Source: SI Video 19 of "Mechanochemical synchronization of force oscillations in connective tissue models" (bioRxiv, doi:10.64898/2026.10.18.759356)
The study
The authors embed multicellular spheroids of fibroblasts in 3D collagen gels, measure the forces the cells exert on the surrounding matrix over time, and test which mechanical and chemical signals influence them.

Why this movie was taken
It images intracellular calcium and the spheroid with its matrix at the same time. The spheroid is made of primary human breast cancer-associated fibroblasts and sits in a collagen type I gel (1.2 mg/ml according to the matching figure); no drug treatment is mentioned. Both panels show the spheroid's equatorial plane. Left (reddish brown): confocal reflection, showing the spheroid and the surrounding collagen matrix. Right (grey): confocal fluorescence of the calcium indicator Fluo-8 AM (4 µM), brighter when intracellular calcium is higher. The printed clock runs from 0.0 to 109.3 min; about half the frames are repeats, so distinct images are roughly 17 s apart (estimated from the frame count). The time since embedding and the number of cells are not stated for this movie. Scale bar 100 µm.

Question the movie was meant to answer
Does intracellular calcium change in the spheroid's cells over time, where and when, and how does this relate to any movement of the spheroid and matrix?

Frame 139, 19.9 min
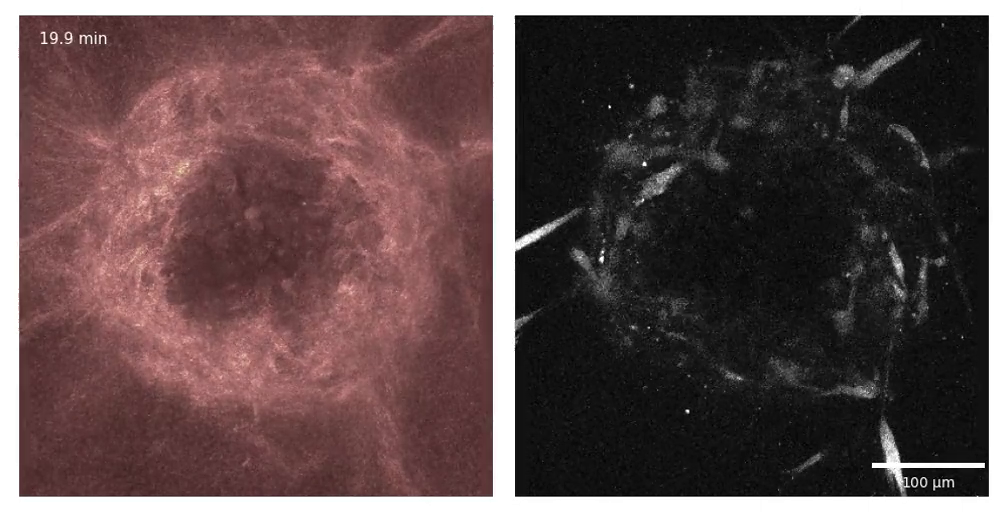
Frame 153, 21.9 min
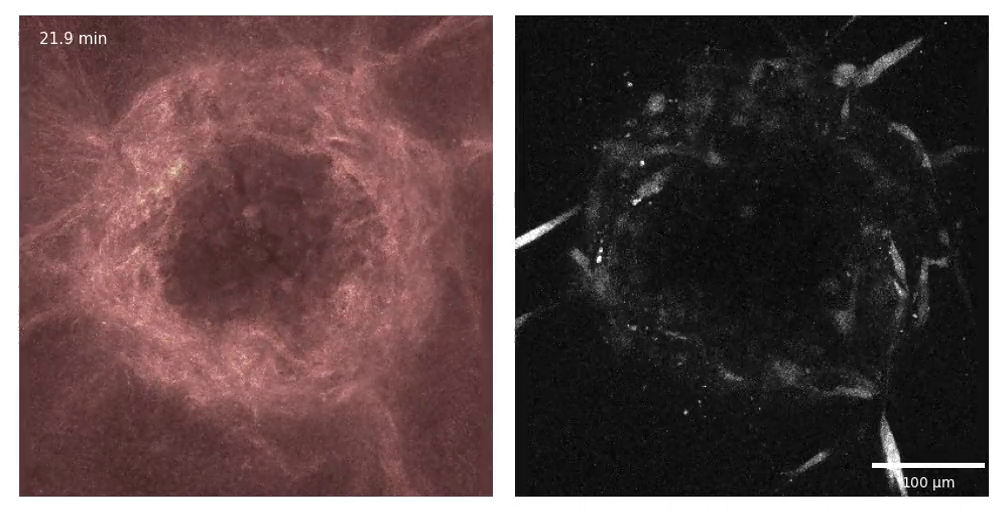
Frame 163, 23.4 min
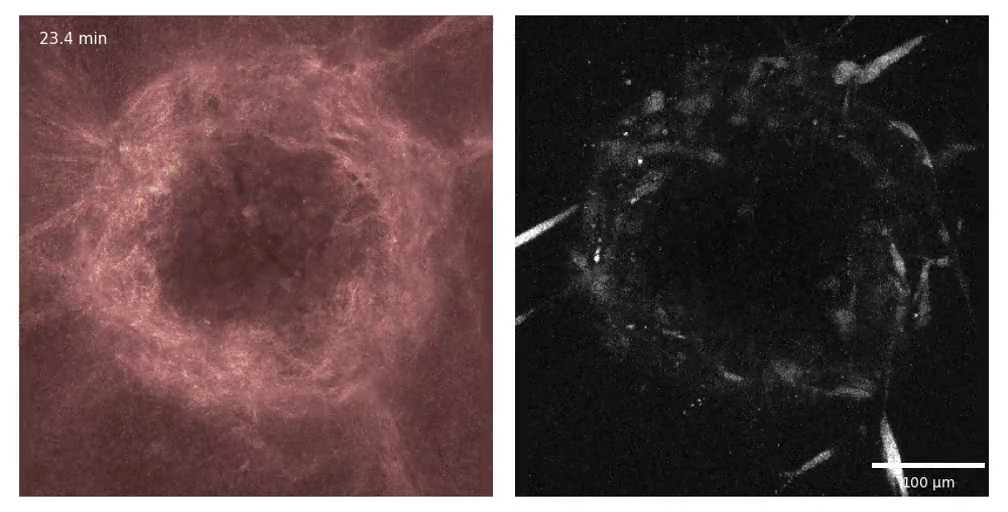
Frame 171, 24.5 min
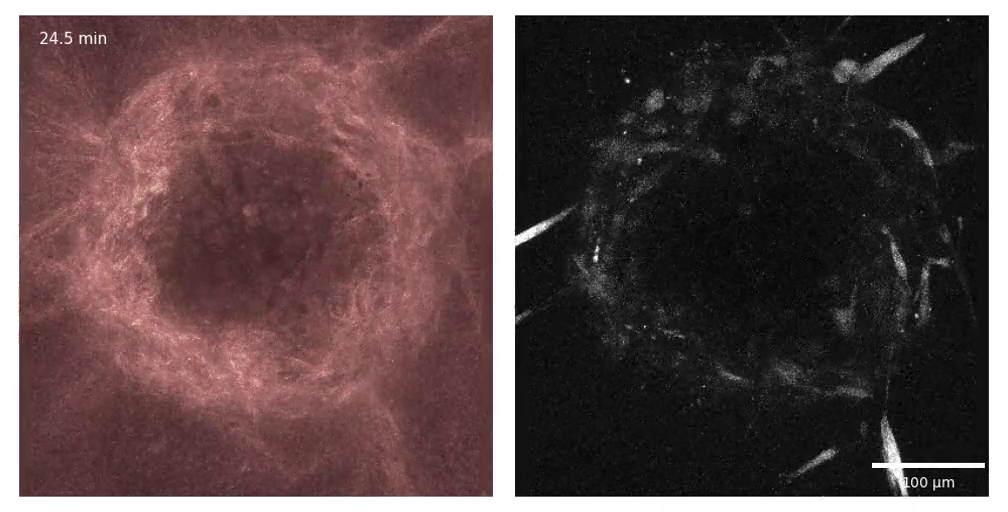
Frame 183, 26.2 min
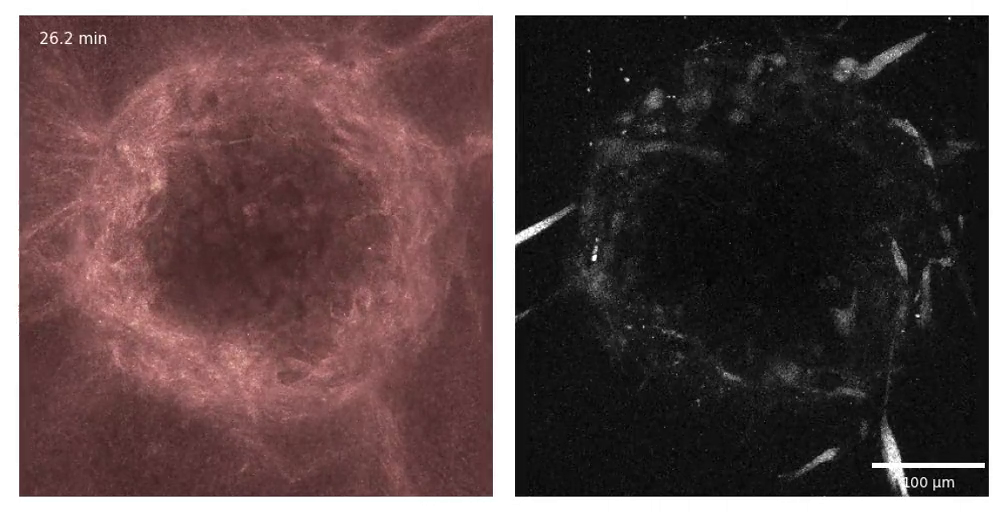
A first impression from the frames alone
Multi-cell calcium bursts coincide with loss of pull on the gel, not with extra contraction. Both shell-wide Fluo-8 bursts (19.6-21.1 and 52.8-54.5 min) fall within about a minute of the gel reversing from slow inward creep to outward recoil on every side (about 4-5 and nearly 4 µm). All tightening proceeds without a multi-cell burst. In general, calcium-calmodulin-MLCK should strengthen contraction, so a collective rise tied to release has the unexpected sign. Inference: calcium may end traction (cortical actin disassembly, adhesion release, calcium-activated proteases), or a brief contraction hidden by 17 s sampling may exceed adhesion strength, or peak tension may cause both. Two coincidences make chance unlikely but do not set the direction.

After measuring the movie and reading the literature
Calcium waves mark when fibroblasts release the gel
In one ball of fibroblasts pulling on a collagen gel, both calcium waves that ran round the outer cells fell at the start of the two largest of three gel recoils; the paper's own graph already shows similar timing, and whether calcium causes the release is untested.

The coincidence is real; the cause is untested, since no perturbation or fast local traction is available for this spheroid. In 109 minutes the shell's fluorescence has two collective peaks, at 19.9 and 53.1 min. Each is a wave from the upper shell to the lower or left shell in about a minute. Both (2 of 2) fall at the start of the two largest outward movements of the collagen, 5.6 and 4.2 µm, seen in every outer tile. A focal jump at the last frame opens the dark core but gives no outward shift outside it, though tracking was poorer there. Some z-motion does accompany release.

Several measurements go against a simple calcium trigger. In 2 of 2 events the gel starts to move level with, or up to about a minute before, the visible burst: 52.1 against 52.8 min in the second. The fastest recoil follows 1.5-2.5 min later. A third release of 1 µm at 78.4 min has only scattered calcium and no collective peak. A whole-movie shift test was weak (p = 0.035 and 0.068), with calcium activity tracking past displacement slightly better than future displacement. Sector onsets were too scattered to order. No inward twitch precedes any of the three releases in the outer average, which speaks against a hidden contraction without excluding a local or very brief one.

The paper carries most of this. Fig. 7c has a calcium peak at 5 of 5 force maxima, but also about five near minima, and there calcium begins to rise while force still climbs, unlike the order in this movie. Fig. 7d appears to show this movie's first wave. The authors place the wave "at the onset of a force pulse", and a pulse by their definition is a brief rise and a rapid fall. Not stated in the passages I read is the contrast in sign: in microtissues calcium peaks about a minute before peak compression, and SI Video 20 shows shortening during the wave.

EGTA at 5 mM raises steady force and strongly cuts the pulses, as loss of a calcium-dependent release would; weakened cadherin contacts could do the same, and pulses persist at 1 mM. Calcium-mediated actin reset fits the time scale but largely spares stress fibres, and earlier myofibroblast work ties calcium to contraction.

Verdict: a true coincidence in one spheroid, already plotted by the authors for similar pulses; the causal reading stays open.

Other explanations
1. Calcium triggers the release, by cortical actin reset or adhesion loss (about 25 %). For: EGTA 5 mM; fastest recoil after the wave; calcium rising before the force maximum in Fig. 7c; CaAR acts within minutes. Against: recoil onset level with or before the burst in 2 of 2 events; 1 of 3 releases without a collective burst; CaAR largely spares stress fibres and stiffens the subcortical cell. No actin or adhesion was imaged. 
2. Calcium drives a brief contraction that then collapses (about 20 %). For: Fig. 1c and the text describe a brief force rise before each drop; Fig. 7c calcium rises while force still climbs; in 28 microtissues calcium peaks about 1 min before peak force. Against: in 0 of 3 releases here does an inward twitch beyond noise precede the recoil; a local or sub-17 s twitch is not excluded. 
3. Focus or z-shift (about 5 %). Against it: the last-frame focal jump enlarges the hole yet gives -0.03 µm in the outer tiles (44 % outward), though tracking quality was only 0.64 there; calcium spikes run in sequence by sector. For it: core reflectance and Fluo-8 fall during release, so some z-motion is likely, and the slow Fluo-8 fall is not counted. 
4. Chance (about 5 %): only two bursts, and the whole-movie shift test was weak (p = 0.035 and 0.068).

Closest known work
Nearest, opened: source preprint 10.64898/2026.10.18.759356 (PMC13738475): same system, and Fig. 7c plots nearly the same phase. Left as new: only the finer order in one spheroid (recoil onset level with or before the burst, 2 of 2) and the contrast in sign with microtissues. 
PMC5140269 (opened in passages): calcium-mediated actin reset; cortical actin lost and ER actin gained within about two minutes. Same: calcium followed by cortical actin loss on this time scale. Differs: no traction measured; stress fibres less affected; subcortical stiffening. 
PMC3653915 (opened in passages): its introduction cites myofibroblast calcium oscillations that correlate with subcellular contraction of about 100 pN and 400 nm. Same: periodic calcium in contractile fibroblasts. Differs: calcium goes with contraction. 
PMC6299091 (search abstract only): gap-junction calcium oscillations in feather mesenchyme; no force in the abstract. 
Searches 21-23, 28-30, 34 and 37 showed no other paper whose opening reports calcium bursts at force release in fibroblast collectives.

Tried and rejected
Block detector with a 12-min baseline: dominated by plateaus at 27-30 and 60 min as cells move in z; replaced by a 5-min baseline and the ring mean. Per-sector recoil onsets: too noisy to order against local calcium. First scale-bar estimate was wrong (471 px); corrected to 113 px, so the µm axis in a check is not used. Core brightness and hole size as release measures: rejected, since a focal jump changes both. SI Video 7: outward pulses seen, but averages too noisy to settle whether an inward twitch comes first; the lower-right spheroid drifts slightly inward before its pulses. Last frame excluded as a focal splice.

